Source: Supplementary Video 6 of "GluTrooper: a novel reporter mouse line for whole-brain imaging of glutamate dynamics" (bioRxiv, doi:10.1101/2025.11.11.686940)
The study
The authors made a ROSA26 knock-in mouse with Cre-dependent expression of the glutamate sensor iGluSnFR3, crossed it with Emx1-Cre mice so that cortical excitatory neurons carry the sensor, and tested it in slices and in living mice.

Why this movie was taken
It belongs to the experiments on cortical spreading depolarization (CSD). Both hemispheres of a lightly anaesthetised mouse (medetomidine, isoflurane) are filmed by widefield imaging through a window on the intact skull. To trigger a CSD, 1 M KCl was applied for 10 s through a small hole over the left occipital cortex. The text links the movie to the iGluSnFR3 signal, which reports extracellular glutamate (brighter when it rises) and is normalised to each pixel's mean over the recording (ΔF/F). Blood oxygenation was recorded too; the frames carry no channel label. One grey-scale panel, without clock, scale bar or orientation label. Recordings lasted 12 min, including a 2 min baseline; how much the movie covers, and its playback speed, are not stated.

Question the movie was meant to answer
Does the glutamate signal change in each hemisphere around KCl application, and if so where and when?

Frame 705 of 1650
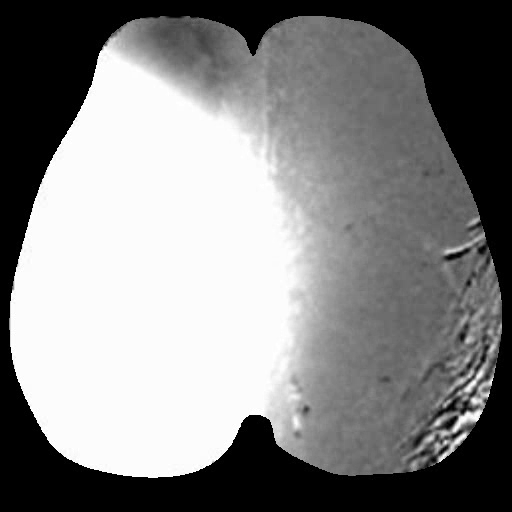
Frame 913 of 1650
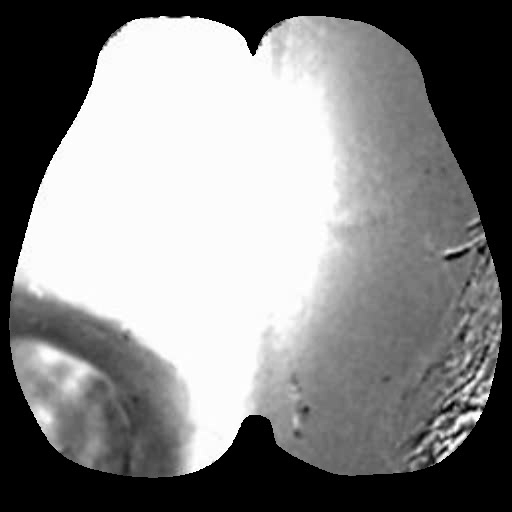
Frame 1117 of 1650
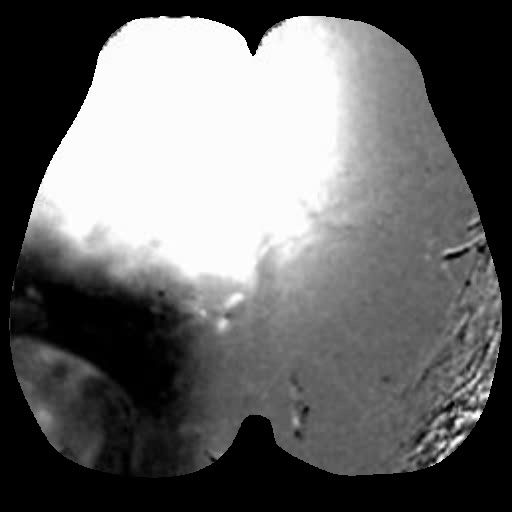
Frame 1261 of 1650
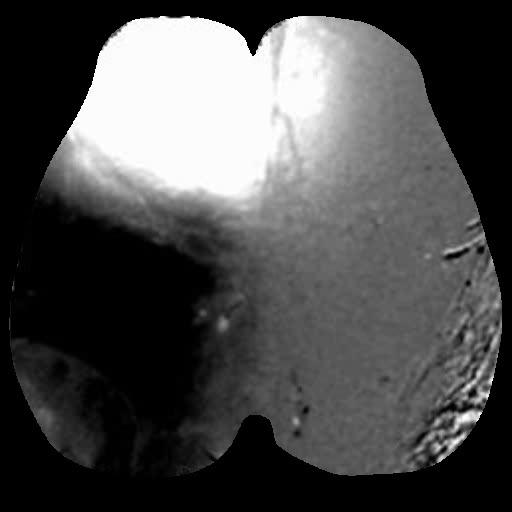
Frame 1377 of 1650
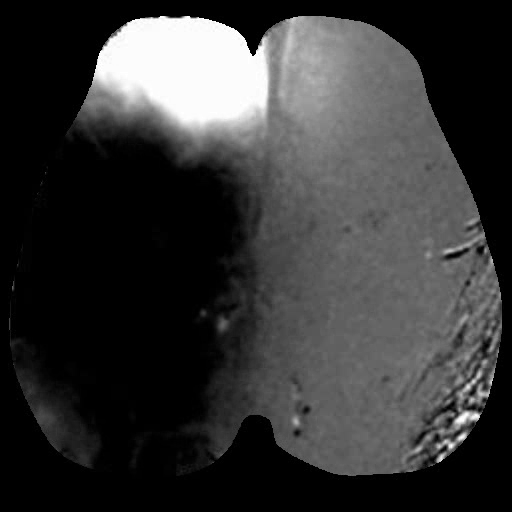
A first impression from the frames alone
Right frontal brightening peaks away from the midline, across a darker gap beside saturated left cortex. Seen: at 754–848 the frontal tissue just right of the midline stays grey behind a sharp straight border, although left frontal cortex next to it is bright or saturated. By 1225–1272 a separate bright island lies lateral to a thin dark line. It fades by 1413, while the left pole is still bright. Inference: simple scatter should fall off smoothly from the midline, so either a midline vein suppresses the change there, or right frontal cortex has a response of its own, such as homotopic or callosal glutamate release. Local fluorescence normalisation could also shape the profile. The study's modest contralateral response is described as largest frontally, which makes this island the best place to look for a real one.

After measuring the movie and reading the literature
Right frontal island is spillover beside a vein
In one movie of a spreading depolarization in the left half of a mouse brain, a bright patch in the right frontal cortex seems separated from the left by a dark line, but it is best explained as light scattered across from the very bright left side and cut by what looks like a blood vessel, rather than as glutamate released on the right.

This rests on one event in one animal, with the brightest part of the patch clipped. No vessel map, raw fluorescence or left-only sensor exists to test the cause directly.

When the left hemisphere undergoes spreading depolarization, a bright patch appears in right frontal cortex, separated from the left by a thin dark line. Both are really in the movie. Does the right frontal cortex release glutamate of its own?

The line is 10-14 pixels wide over most of its length in a brain about 490 pixels wide, straight, and forks caudally. It deepens late: at the same neighbour brightness it is darker on the fall than on the rise in 13 of 13 row bands, while 39 vessel-free pairs change slightly the other way. Fixed shading should largely cancel in a per-pixel ratio, so something there changes with time. I infer a vein or sinus edge, more likely gaining blood than moving: tissue landmarks shift at most 1.6 pixels. The vessel itself is not seen independently.

Apart from this line the patch does not peak far from the midline. In 11 of 13 bands its brightest point is the line's immediate shoulder. The true peak is clipped.

Outside the clipped core the right signal behaves as leaked light. Left sources and one spreading function explain 94% of the variance in 525 right blocks. Fitted to caudal rows alone they predict the frontal blocks (R2 about 0.95), slightly too brightly. Adding a frontal source timed by mirror-image left cortex gives -1 grey level, where the patch's flank peaks at 109; injected sources of 10, 20 and 40 came back as 9, 19 and 39. More lateral pixels do not rise later. Published simulations give millimetre spreads.

Against this, the model predicts too much light right beside the midline, needs a brighter front than back on the left, and assumes the clipped left amplitudes. Inside the core mirror and midline timings nearly coincide, so a small callosal response there is not excluded.

The paper plots the contralateral rise, largest frontally in six mice, and calls it an indirect response. Its Fig. 5A shows the patch and line uncommented, and it does not discuss scatter between hemispheres. The outcome is a caution: in this movie, spill alone accounts for the contralateral frontal rise where it can be measured. The six-mouse average and the separate claim about faster spontaneous events were not tested.

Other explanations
1. Homotopic or callosal glutamate release in right frontal cortex. For: the authors' reading; anatomically plausible; mirror and midline timings nearly coincide in the island itself. Against: fitted mirror-timed component -1.0 grey where 10 would have been recovered; a mirror-timing model with a free gain per block fits worse (R2 0.86-0.87) than nearest-left timing (0.92) or scatter with five global parameters (0.94). The test covers x=328-375, not the clipped core, and cannot see a response shaped like the scatter itself. About 6% as main cause.
2. CSD crossing to the right. Against: no outward march, smoothly graded amplitude, no deep black phase afterwards. About 2%.
3. Normalisation alone (each pixel divided by its own mean). It shapes baselines, but fixed absorption largely cancels and does not give the rise/fall asymmetry in 13 of 13 bands. About 5%.
4. For the gap, vessel dilation or haemoglobin change versus displacement. Tissue landmarks moved at most 1.6 px; the local minimum sits at x~275-280 on the rise and 274-279 on the fall, drifting to 271-279 late (two of 13 bands also show a second minimum). So there is only a small medial drift, against a large displacement. A rise in blood fits the paper's post-CSD left HbO increase; neither is tested.
5. For the gap, a non-vascular boundary such as the fissure edge. The fork speaks against it; without a vessel map it stays open.

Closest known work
Nearest, opened: PMC7647397, 'Sources of widefield fluorescence from the brain'. Same: photons from one source spread over millimetres (95% within 2.6-3.9 mm diameter), each pixel averages about 1 mm radius. Differs: GCaMP simulations and beads, no CSD, no midline spill. What is left as new is only the application: in this one CSD movie, spill accounts for the contralateral frontal rise outside the clipped core.
PMC11675007, opened: unilateral CSD in rats does not invade the other hemisphere and changes connectivity mainly after the depolarization. Same situation; no glutamate imaging.
PMC12119086, abstract only: haemodynamic occlusion changes fluorescence. Same kind of artefact as the gap; no CSD.
PMC8903698, abstract only: KCl CSD with GCaMP6s in thalamus; not contralateral cortex.
Searches found no paper reporting this gap and island.

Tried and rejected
Vessel displacement: high-pass images suggested a shift from x~270 to ~277, but local minima by row did not bear it out. I dropped it as evidence.
High-frequency noise as a vessel map: too coarse.
Flicker in the right frontal area: SD 3.21 before, 3.06 during; correlation with far-right cortex 0.81 and 0.83. Could be activity or illumination, so not used.
Supplementary Video 5: in the red panel the midline varies most (SD 34-82 against median 13-18 in 6 of 7 rows; row 125 peaks at x=503, elsewhere), fitting a midline vessel; another recording, not a map for this one.
Kernel shape: exponential, exponential/distance and Gaussian give R2 0.939-0.944.
No duplicate decoded frames.

